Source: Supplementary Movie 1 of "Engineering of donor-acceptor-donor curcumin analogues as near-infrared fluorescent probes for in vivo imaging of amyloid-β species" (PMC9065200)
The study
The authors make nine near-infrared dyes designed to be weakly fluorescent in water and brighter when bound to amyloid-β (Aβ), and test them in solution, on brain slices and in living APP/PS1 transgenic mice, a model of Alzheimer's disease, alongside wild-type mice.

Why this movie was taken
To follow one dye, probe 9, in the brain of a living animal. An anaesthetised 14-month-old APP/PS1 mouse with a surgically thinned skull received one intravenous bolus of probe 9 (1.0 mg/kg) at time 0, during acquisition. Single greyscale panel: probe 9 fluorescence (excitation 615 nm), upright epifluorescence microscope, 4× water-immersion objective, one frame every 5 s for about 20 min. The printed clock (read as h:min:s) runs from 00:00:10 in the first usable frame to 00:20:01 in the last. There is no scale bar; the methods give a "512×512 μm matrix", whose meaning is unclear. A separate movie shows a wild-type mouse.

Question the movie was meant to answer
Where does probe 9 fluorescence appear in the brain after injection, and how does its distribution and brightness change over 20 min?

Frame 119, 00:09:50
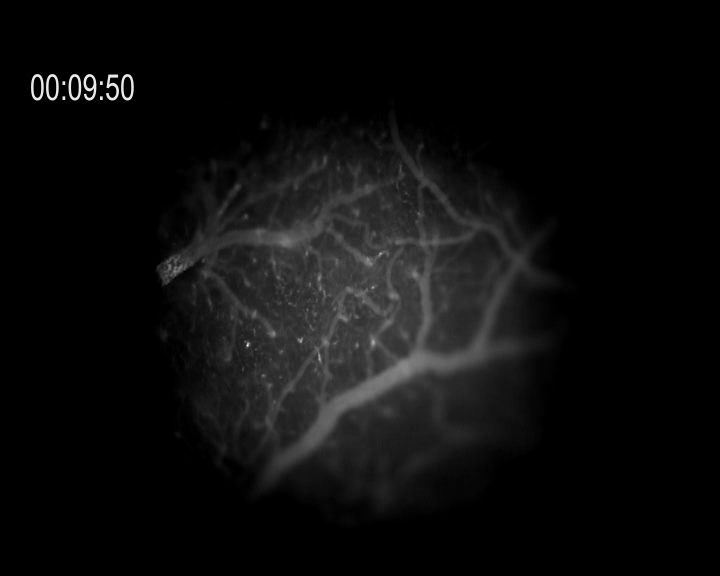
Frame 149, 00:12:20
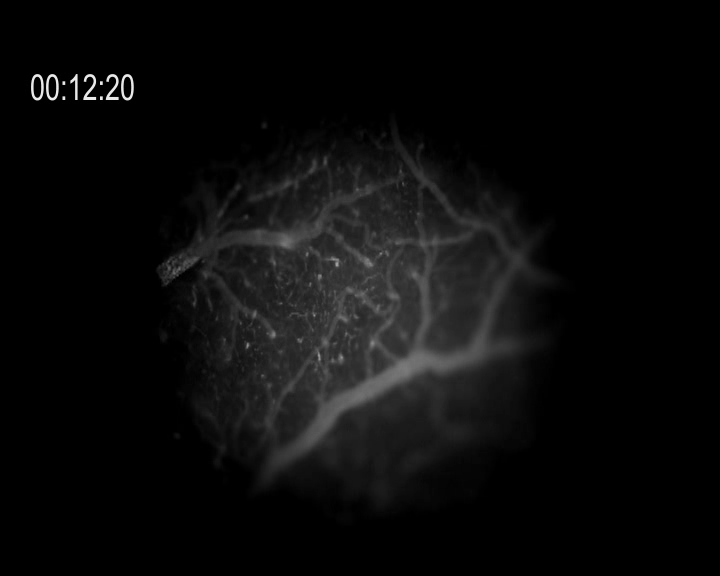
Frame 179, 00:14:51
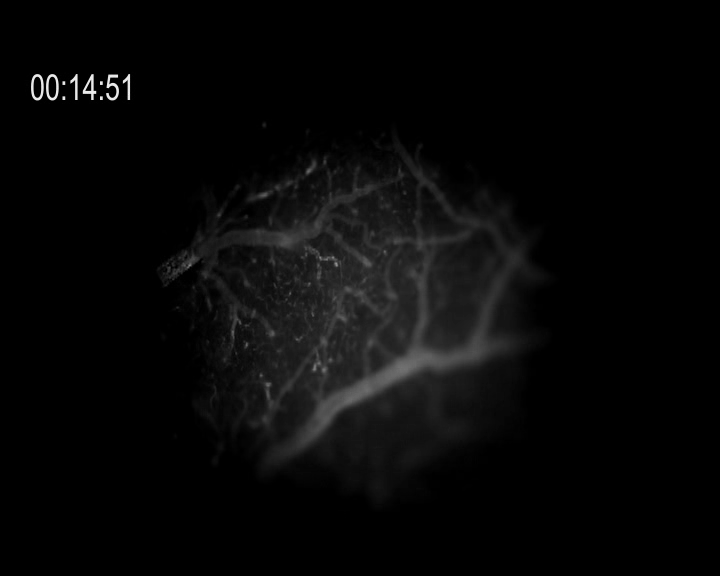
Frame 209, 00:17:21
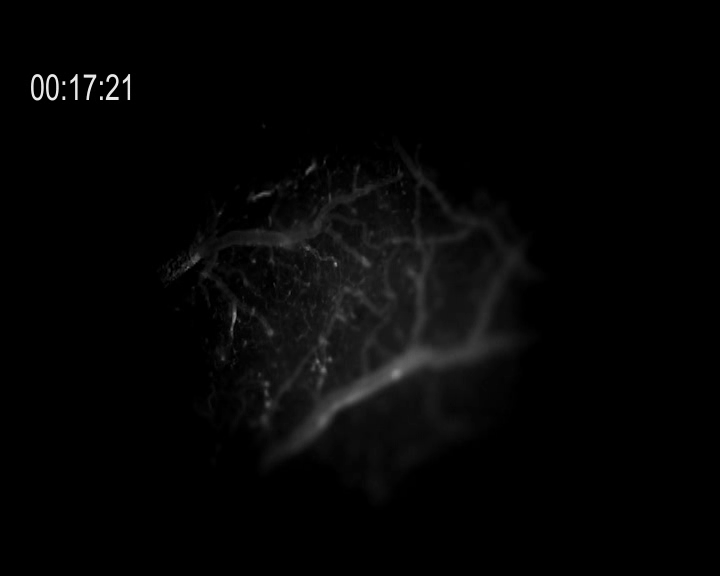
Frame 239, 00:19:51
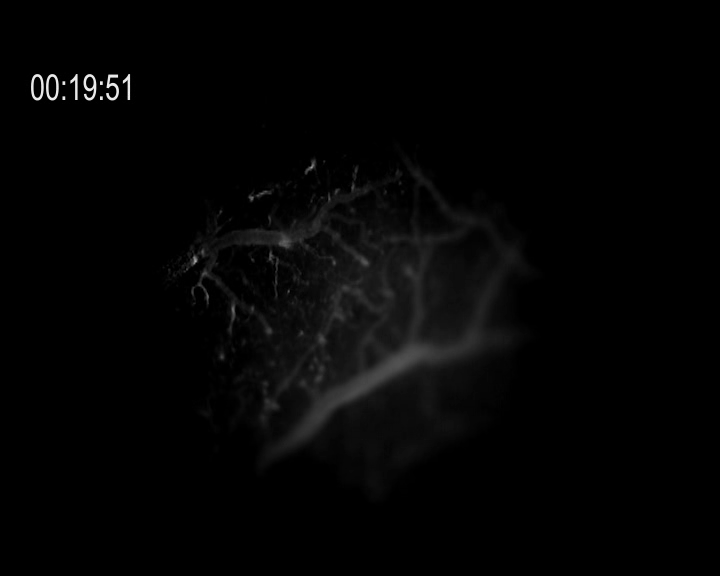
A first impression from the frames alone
Venous outflow falters three times at roughly regular intervals, each time ending in a sudden flush. Seen: dye is held back in the large vein at about 10:00-11:55, 13:45-15:05 and 17:00-18:55. The mid-vein brightens or forms patches, the stretch past the bend darkens, and evenness returns within one or two 5 s frames. Onsets are about 3.8 and 3.3 min apart and releases about 3.2 and 3.8 min apart, and no such episode was noted before 10 min. Arteries and haze show no matching rise, so the cause is local. Known: in narrowed arteries, platelet plugs that grow and then break away give cyclic flow reductions lasting minutes, and microvascular networks can oscillate in flow. Inference: a similar build-and-release cycle may occur at a venous outlet just outside the window, possibly promoted by illuminated dye. Slow changes in anaesthesia, breathing or objective pressure are simpler alternatives. Three events are too few to call it rhythmic.

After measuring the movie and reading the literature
Slow blood in a brain vein briefly reverses
In one anaesthetised Alzheimer's-model mouse, flow in a brain surface vein clearly faltered twice, with a fainter episode between, and in the last one bright blood crept backwards for about a minute before a sudden forward flush.

Tests that would identify the cause (breathing, pressure, platelets, velocimetry) cannot be run on this movie. What can be counted is three late episodes in one vein of one mouse: two clear, one weak, and travelling reverse flow in one.

In the first (about 10:00-11:55) a sharp bright/dark interface stands at the bend for nearly two minutes; the dim zone beyond it first spreads upstream, then clears within frames 141-144. In the third (about 17:00-18:55) separate bright patches travel from the bend back past the tributary junction. The forward direction is known from the first filling front, so this is slow reverse flow rather than dye merely held back. Whole-vein correlation agrees: upstream shifts in the third episode, zero in four quiet windows. The second episode (about 13:45-15:05) is only a faint dimming and recovery, with no coherent motion.

The lower segment brightens at all three releases, by an amount none of 137 control frames reaches. There are no repeated frames and no image jumps.

Several measurements go against the first reader or against my own first reading. Tissue beside the vein also brightens at the second and third releases, so those are not purely local and the second flush is only modestly above its surroundings. Vein width, which I first read as arguing against a plug, changes differently at different sites and decides nothing. The vein was also slow to fill in the first minute, and saturation hides what followed, so a late start is not established.

The favoured account is a near-stagnant vein close to a balance point between outlets, tipping into stasis or reflux when driving pressure falls. This is inference. Sedation, breathing, pressure on the thinned skull, or a plug outside the window remain possible. A plug alone does not readily explain reversal, which needs another open outlet, or the shared haze changes. Patches may be dye-rich or plasma-rich blood; one channel cannot tell.

The wild-type movie shows no such event (0 of 1), but its comparable trunk is poorly visible, so no link to amyloid can be drawn. Figure 7 and Figure S50, both opened, do not plot or enlarge these events, and no passage found in the text or supplement describes them. The nearest paper opened, on venous steal, gives the principle; what remains new is a directly imaged example, complete once. That is worth a velocity recording with breathing and pressure logged, not a claim of rhythm.

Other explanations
1. Build-and-release plug at an outlet outside the window, possibly light-promoted. For: gradual onset, abrupt end, late in a long illumination; the lower segment is not narrowed. Against: no plug seen, field-wide haze change in ep2-3, and reversal needs another open outlet. Untested: platelets, outlet view. ~25%.
2. Objective, meniscus or breathing pressure on the thinned skull. For: field-wide changes in ep2-3. Against: no displacement or focus jump at release. ~25%, overlapping with the best explanation.
3. Purely optical, display or bleaching artefact. Ep1 and ep3: ~5%, because a standing front and travelling patches lie inside one vessel. Ep2: ~35-40%, because nearby tissue also brightens at release and the field edge is shrinking.
4. Aliasing: 5 s frames could make fast forward flow look backward. Against: patches are few, distinct and keep their shape over many frames, and independent patches agree in direction. ~8%.
5. Plasma/red-cell separation making the patches: a contrast mechanism in slow blood, not a cause; not separable in one channel.
6. A regular rhythm: three events of unequal form, one weak. ~5%.

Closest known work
Nearest opened: PMC12028601 (passages), the 'venous steal'/Starling-resistor concept: in low-flow states unequal outflow pressures can divert or stop flow. Same: stall without a plug. Differs: theory, no pial vein imaging in the passages read. Left as new: a directly imaged stall, backward drift and flush in a cortical surface vein, seen in full once.
PMC11526934 (opened in passages): pial veins slower than arteries; MCA arterial branches reverse after occlusion. Differs: arterial, induced.
PMC4332216 (opened in passages): thin-skull pial imaging; mentions only rare brief capillary red-cell stops.
PMC13235014 (opened in passages): adding an alpha2-antagonist improved skin microcirculation and pulse rate in medetomidine-midazolam rats. Different organ and species.
PMC5997957 (abstract only): clotting of an ascending cortical vein in mouse can trigger spreading depression. Induced.
PMC4245213 (abstract only): thin-skull OCT method.
Title/abstract searches found no repeated spontaneous stall, reversal and flush in a pial vein; older intravital work outside open access was not searchable.

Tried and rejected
Drift and frame jumps (none at release); duplicated frames (none); field-wide gain as sole cause (ep1 and ep3 differ from neighbours; ep2 only modestly); focus jump (none); vein narrowing as evidence against a plug (withdrawn, sites disagree); patch motion in ep1 and ep2 (ep1 small and two-way, ep2 none); wedge retreat in ep2 (not found by fixed threshold); same event in the upper vein or tributaries (not clearly); regular rhythm (too few). Wild-type veins: none, weak control. Speeds kept in px because the movie has no scale bar.

